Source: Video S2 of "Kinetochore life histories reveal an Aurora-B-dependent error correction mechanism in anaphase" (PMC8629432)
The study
The authors film dividing human hTERT-RPE1 cells (non-transformed, near-diploid) by lattice light-sheet microscopy, track individual kinetochores in 3D through metaphase and anaphase, and compute for each one, over time, its position relative to the centre of the group of kinetochores bound for the same daughter cell.

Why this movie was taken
It shows one representative cell used to illustrate that position measure. One allele of NDC80 is tagged with eGFP, so the white spots are kinetochores; chromosome arms, microtubules and spindle poles are not labelled. Single panel, maximum-intensity Z-projection. The two red marks annotate one kinetochore, called k1, and its sister; which mark is k1 is not labelled in the frames seen. Full volumes were acquired every 4.7 s (93 planes, 307 nm apart). No clock or scale bar is visible in the frames seen. The drug treatment of this cell (DMSO or nocodazole washout) is not stated.

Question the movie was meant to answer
How do the two marked sister kinetochores move over time, relative to each other and to the other kinetochores in the cell?

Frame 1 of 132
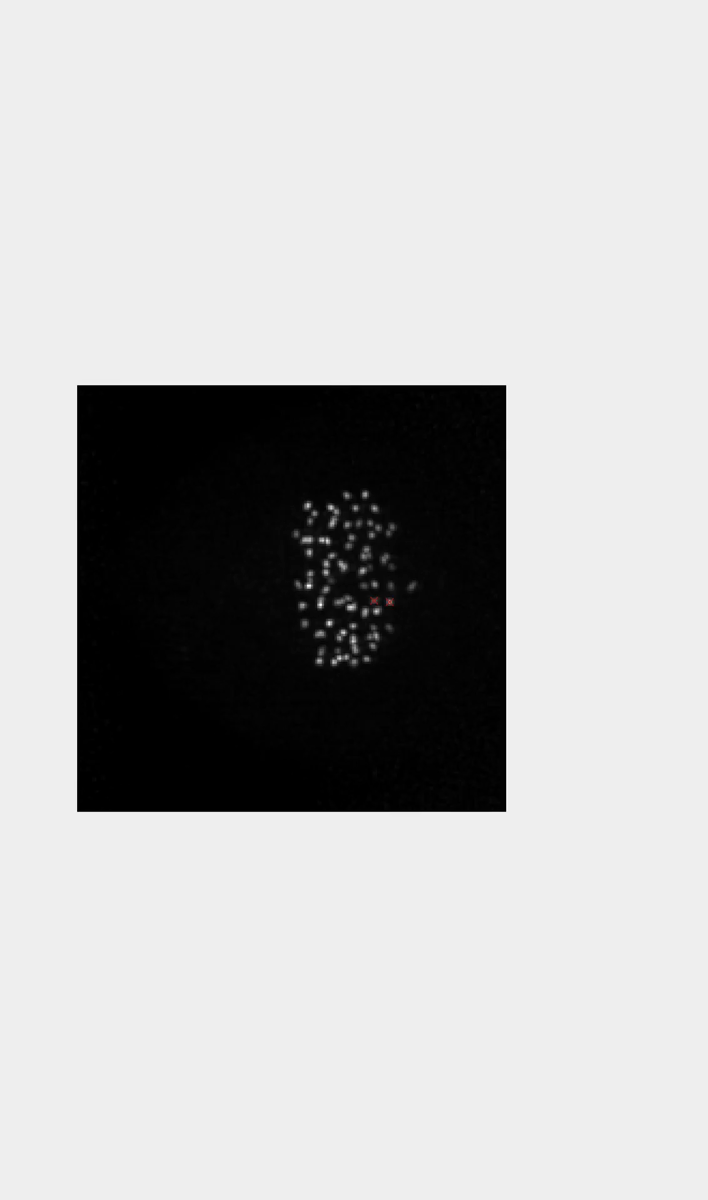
This RPE1 cell is in metaphase, or very close to it, with sister chromatids apparently still joined. Its kinetochores form one broad band, with no clear gap dividing them into two daughter-bound groups. Ndc80-eGFP marks the outer kinetochore, where the NDC80 complex grips microtubule plus ends; the spindle that holds them is unlabelled. Each chromosome carries two sister kinetochores, normally attached to opposite poles, with centromeric cohesin resisting the pull. In human cells, growth and shrinkage of the attached microtubule bundles make pairs oscillate about the equator until the checkpoint is satisfied and separase cuts cohesin, letting the sisters part.

The band's long axis shows the plate roughly edge-on, so the spindle axis probably runs across it. The marked sisters lie near one face of the plate, a short distance apart and lined up across the band, as expected for a bioriented pair, although one frame cannot prove correct attachment. Their off-centre position could be an oscillation excursion or incomplete alignment; a few other kinetochores lie as far out or farther, and the band's width may partly reflect tilt in the projection.

Tracking will test whether each marked sister keeps pace with the group bound for its own daughter cell, or lags, as a merotelic kinetochore attached to both poles can.

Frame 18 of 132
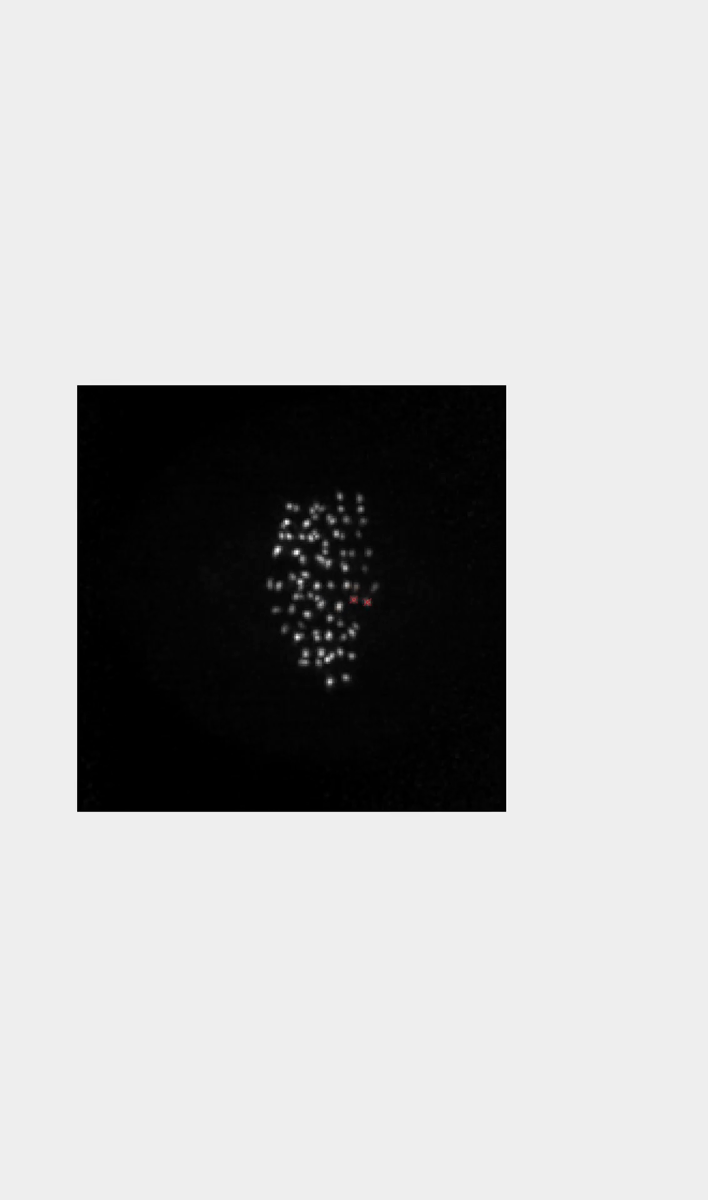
The cell is still in metaphase about 80 s later: cohesin apparently still joins the sisters, as no gap opens to split the kinetochores into two groups. Individual kinetochores keep rearranging within the plate. The outlier beyond the marked pair draws in over about 45 s until it lies level with or just inside the outer sister, waits there briefly, and by the end is moving out again. That reversal suggests an oscillating pair rather than one that was only finishing its alignment.

The marked sisters stay a nearly constant short distance apart, probably because centromeric cohesin balances opposing microtubule pulls, and neither sister breaks away. They remain near the same face of the plate, so their off-centre position persists. This could reflect unequal pulling or attachment on the two sides, but one projected pair cannot show that.

The whole plate drifts steadily toward the opposite face, carrying the pair with it, so most of their apparent travel is shared motion, probably of the spindle or cell. The plate also lengthens slightly, through slight rotation or rearrangement.

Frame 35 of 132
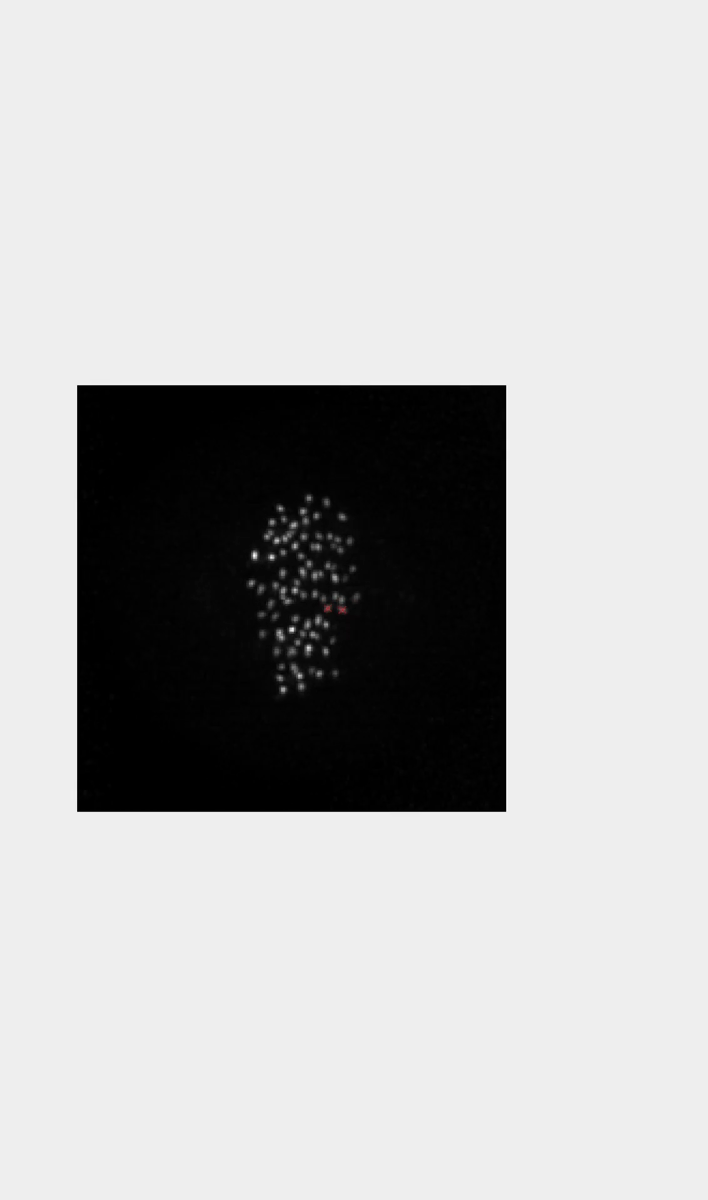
The cell stays in metaphase through about 160 s, with cohesin apparently still holding the sisters together: no gap opens between two daughter-bound groups. The unmarked outlier now looks like an oscillating kinetochore. It sits beyond the marked pair early on, draws in to about the outer sister's level midway, then moves out again; with the earlier inward turn this gives a cycle of roughly 80 s. That is close to the 84 s metaphase period measured in RPE1 cells [PMC12935310], and makes late alignment an unlikely explanation. Probably its own microtubule bundle and its sister's alternate between shrinking and growing.

The marked sisters move together and also swing within the plate, inward, outward and inward again by about half their own spacing, on a different schedule from this neighbour. Each chromosome is evidently steered largely by its own attachments. Their spacing widens a little midway and then narrows, perhaps centromere stretch and recoil, though rotation in projection could do the same. They remain off-centre while the whole plate keeps drifting toward the opposite face, carrying them along.

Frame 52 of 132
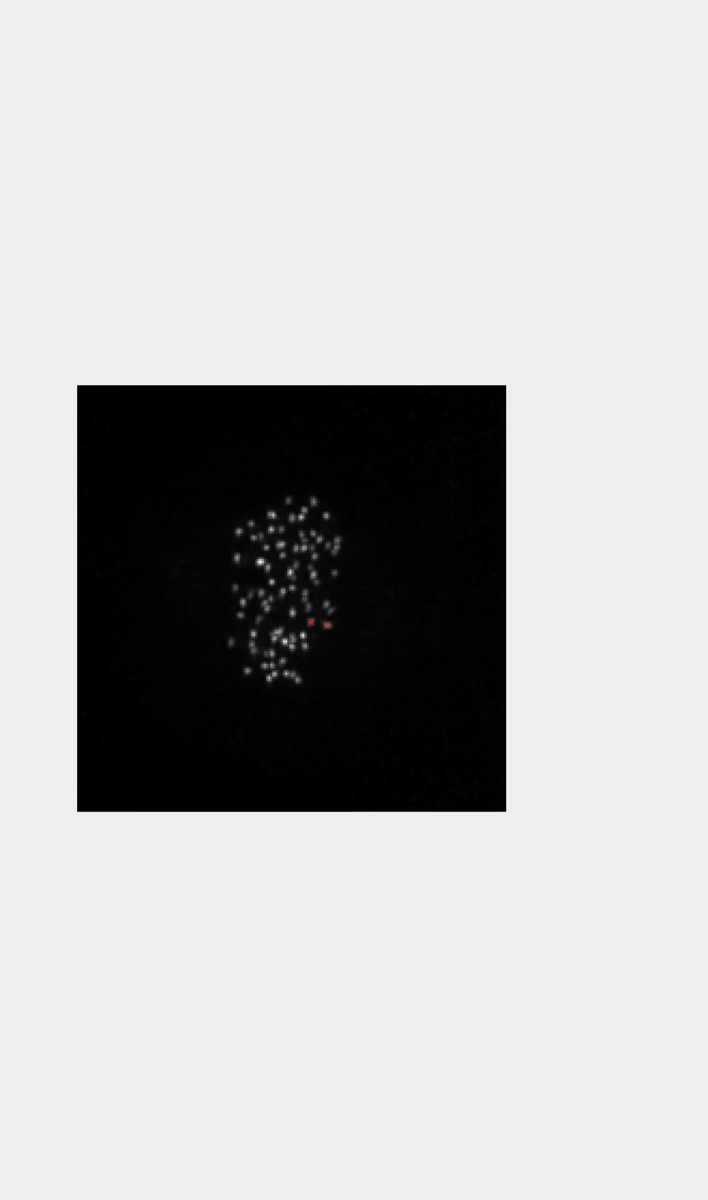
The cell is still in metaphase at about 240 s: its kinetochores remain one band with no daughter-bound gap, so cohesin is apparently still intact. The outlying neighbour strengthens the oscillation reading. It stays beyond the marked pair at first, draws in level with or slightly inside the outer marked sister over roughly 40 s, then begins edging out again. Its microtubule bundle and its sister's have probably switched again between growth and shrinkage.

The marked pair oscillates too. It moves toward the equator until about 180 s, travels back outward by roughly one sister spacing until about 220 s, then starts inward again. This swing is smaller than the neighbour's and partly opposite in timing. The two sisters keep together, their spacing widening only slightly, so both attachments probably respond in a coordinated way. Even at its innermost the pair stays on the same side of the plate's middle, so it oscillates about an off-centre position.

The pair shifts along the plate toward its nearer end, and the neighbour shifts the same way. As the plate also appears slightly shorter, some rotation or tilt of the whole spindle is likely, rather than sideways pulling on this one chromosome. The shared drift toward the opposite face continues.

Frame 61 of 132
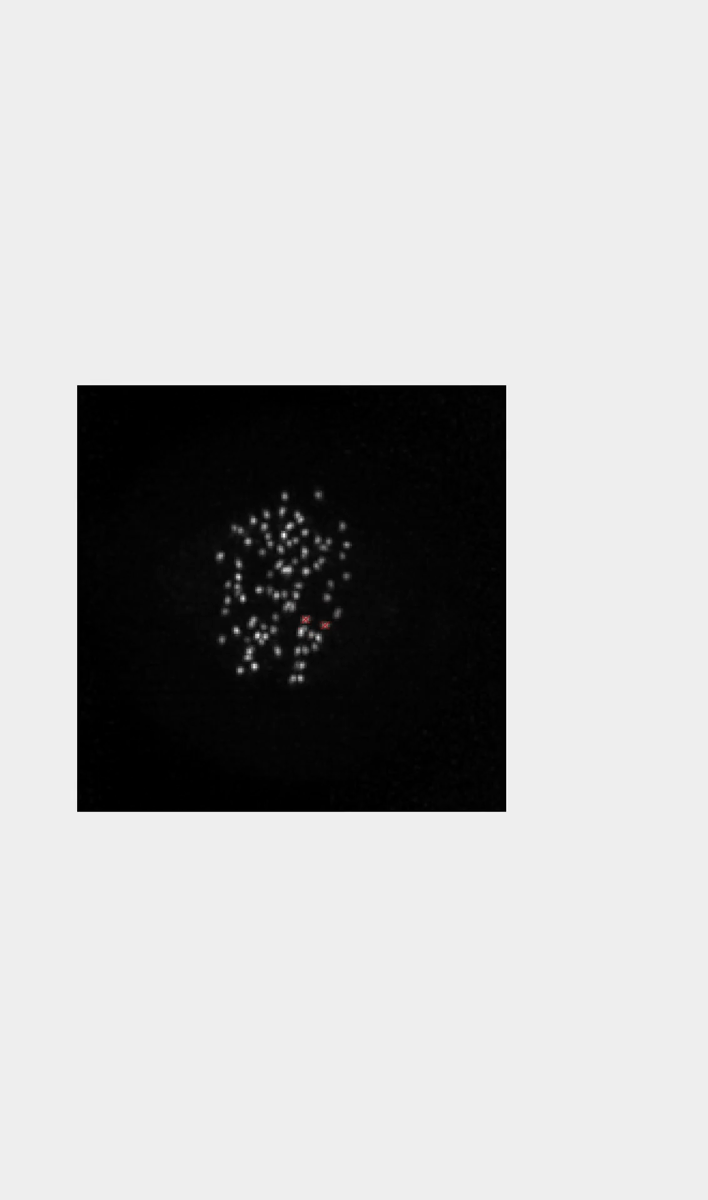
The cell is entering anaphase. At about 265–270 s the band begins to broaden as its two faces move apart, and by about 280 s a gap runs up from the plate's nearer end, dividing the kinetochores there. This implies that the checkpoint has been satisfied and separase is cutting cohesin, so kinetochore microtubules can draw the released sisters poleward. Farther up the plate the groups still overlap, probably because the spindle is tilted in projection or separation has only just begun.

The marked sisters barely respond: their spacing grows only slightly, while kinetochores near them are already separated much more widely. Both sit on the same side of the new gap, so the inner sister, presumably bound for the far daughter group, now trails that group. Its off-centre metaphase position gives it farther to travel. Merotelic attachment holding it back, or late separation of this pair, could also explain the delay; the next minute should help distinguish these.

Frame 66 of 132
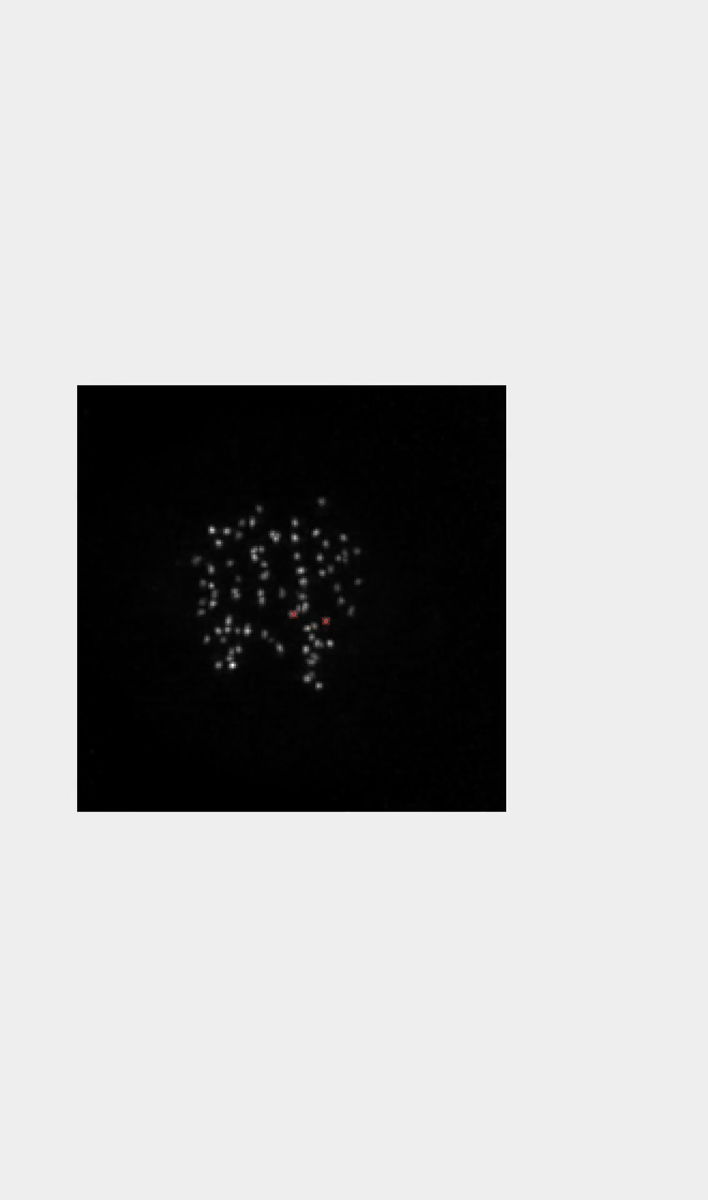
Sister separation has spread along the whole plate by about 305 s. The gap that began at one end now extends between two kinetochore groups, as expected if separase has cut most cohesin and microtubules are drawing the sisters apart. Each group still looks broad, partly because a tilted disc of kinetochores would project that way.

The marked sisters are now clearly parting. Their spacing grows steadily to about one and a half times its previous value, so this pair is no longer firmly joined. Yet it widens by only about half as much as the distance between the group centres. The inner sister has only reached the gap, still beside the trailing edge of the opposite group. The outer sister hardly advances, and its own group's front pulls away from it.

Measured from the middle of the spindle, each sister moves at roughly half its group's speed, so the brake acts on both. Off-centre position alone would not slow them. Late release, or a residual DNA or cohesin link, would explain a shared brake most simply. Merotelic attachment of the inner sister would slow that sister but not, by itself, its partner; the two could act together, and the unlabelled microtubules and DNA leave this open.

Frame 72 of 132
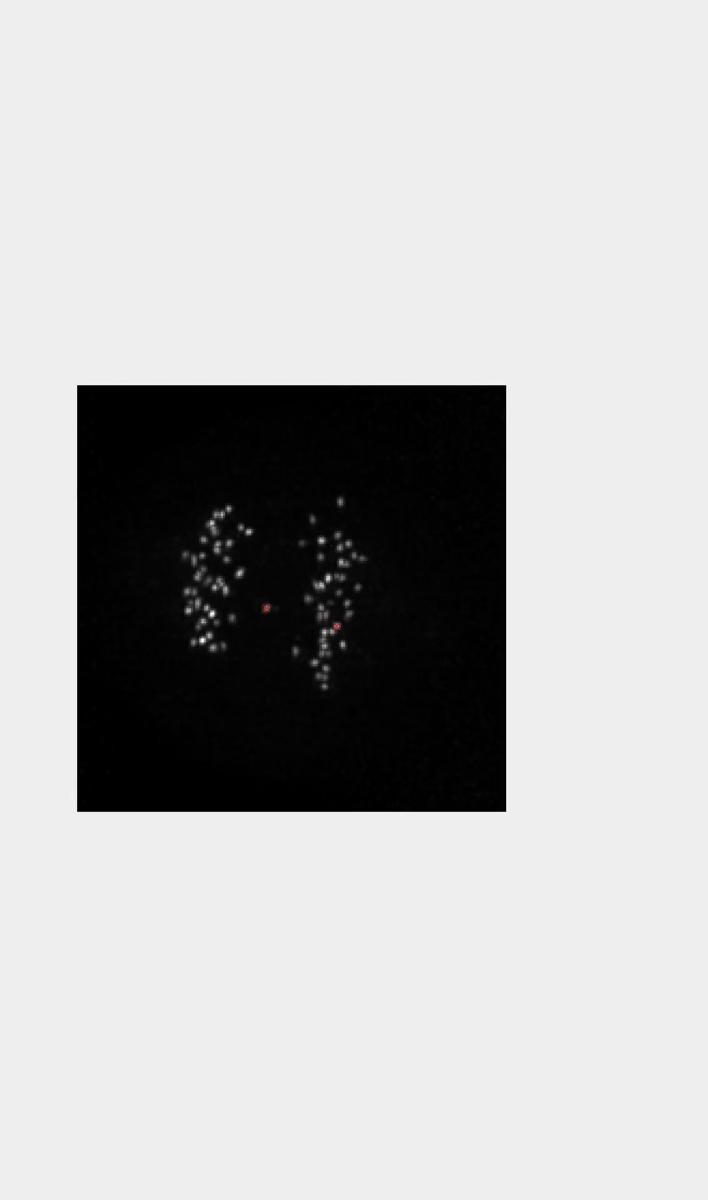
The cell is in mid-anaphase by about 335 s: shortening kinetochore microtubules have probably drawn the sisters into two groups with a clear space between them. Each group has tightened because its rear kinetochores advance farther than its front ones, so the earlier breadth was not only tilt but partly uneven starts.

The marked sisters now part freely. Their spacing roughly doubles in under 30 s, growing at least as fast as the distance between the groups, so a lasting DNA or cohesin link looks less likely. The outer sister sits within its group. The inner sister crosses toward its own group, quickest midway through the interval, but remains alone in the central space because its neighbours moved too. It is now a lagging kinetochore. Once it is clear of its neighbours, faint Ndc80 signal trails from it toward the opposite group. A kinetochore stretched by microtubules from both poles could look like this, so a merotelic attachment dominated by the correct pole now fits better, though a late release could also give the slow start.

An unmarked kinetochore near the plate's end also trails, edging toward the group opposite the lagger's, to which it may belong.

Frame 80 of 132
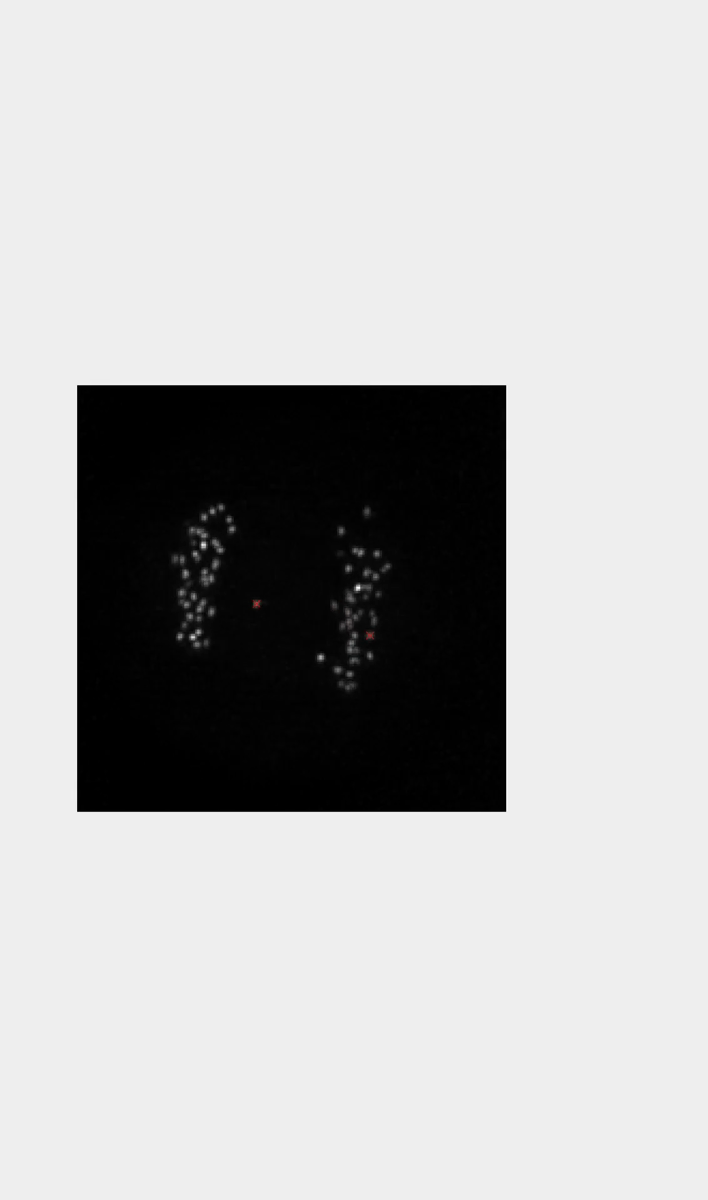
The spindle keeps driving the two sets of chromosomes apart: by about 375 s, the distance between their centres has grown by roughly a third. Shrinking kinetochore microtubules and spindle elongation could both contribute, but the unlabelled poles prevent separating them.

The marked sisters part at least as fast as the groups, further weakening the case for a lasting link between them. The outer sister travels within its group, toward its poleward side. The inner sister is now clearly in its own half of the spindle, yet remains alone behind its group. It loses a little ground at first, then advances late, leaving its lag about unchanged overall. The faint Ndc80 tail still points from it toward the opposite group through most of the interval and has weakened, but not disappeared, by the end. Merotelic kinetochores can stretch this way, so a wrong-pole attachment may be weakening, but the mark hides much of the spot.

The unmarked trailing kinetochore moves with the group nearest it, which supports that group as its destination.

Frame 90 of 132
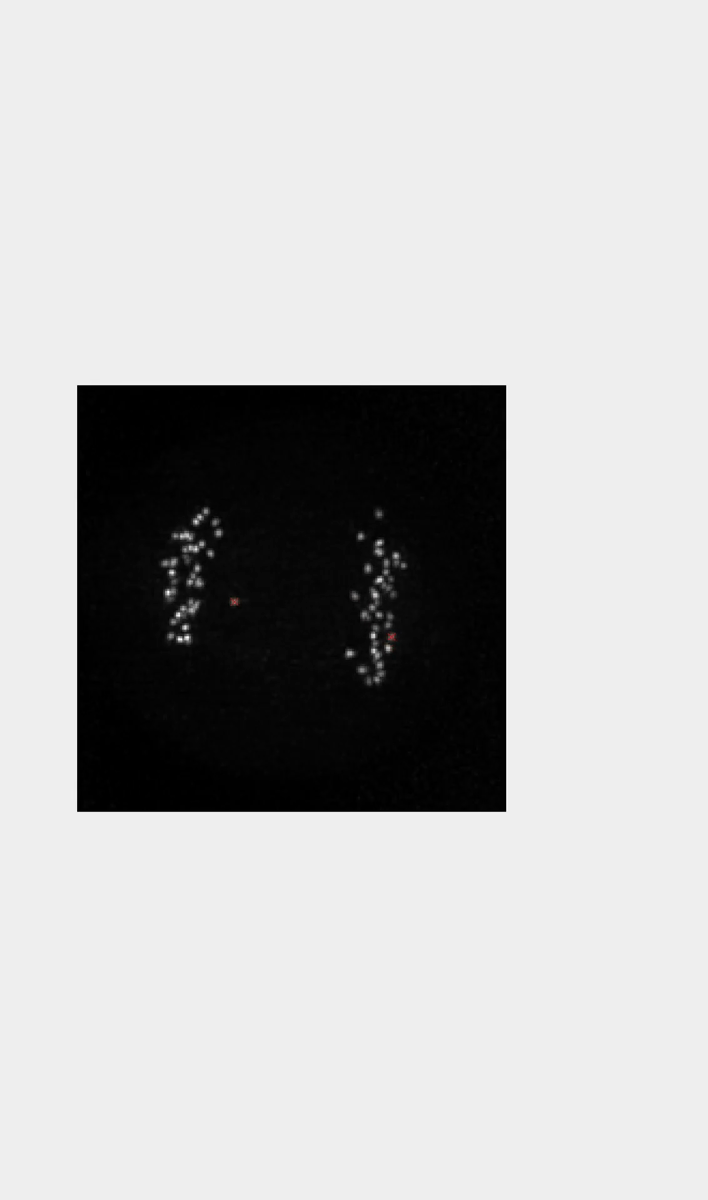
Spindle forces keep separating the two chromosome sets. By about 420 s the distance between group centres has grown by roughly a fifth, and both groups are slightly more compact, perhaps as they converge on their poles.

The lagging inner sister is now gaining on its group: it travels toward the pole slightly faster than the group does, closing perhaps a fifth of the distance, mostly in the second half of the interval. It still sits alone behind the others. Its faint Ndc80 tail shrinks to almost nothing, then shows weakly again near the end, still pointing toward the opposite group. Net pull from its correct pole therefore slightly outpaces any remaining hindrance. That fits a merotelic attachment whose wrong-pole microtubules are lengthening or detaching, though not yet all gone. A kinetochore that started late but is correctly attached could also catch up as its neighbours slow near the pole, so motion alone does not settle the cause.

The outer sister keeps its place toward its group's poleward side, giving no sign that it is still tethered to its partner. The unmarked trailing kinetochore also edges closer to its nearest group.

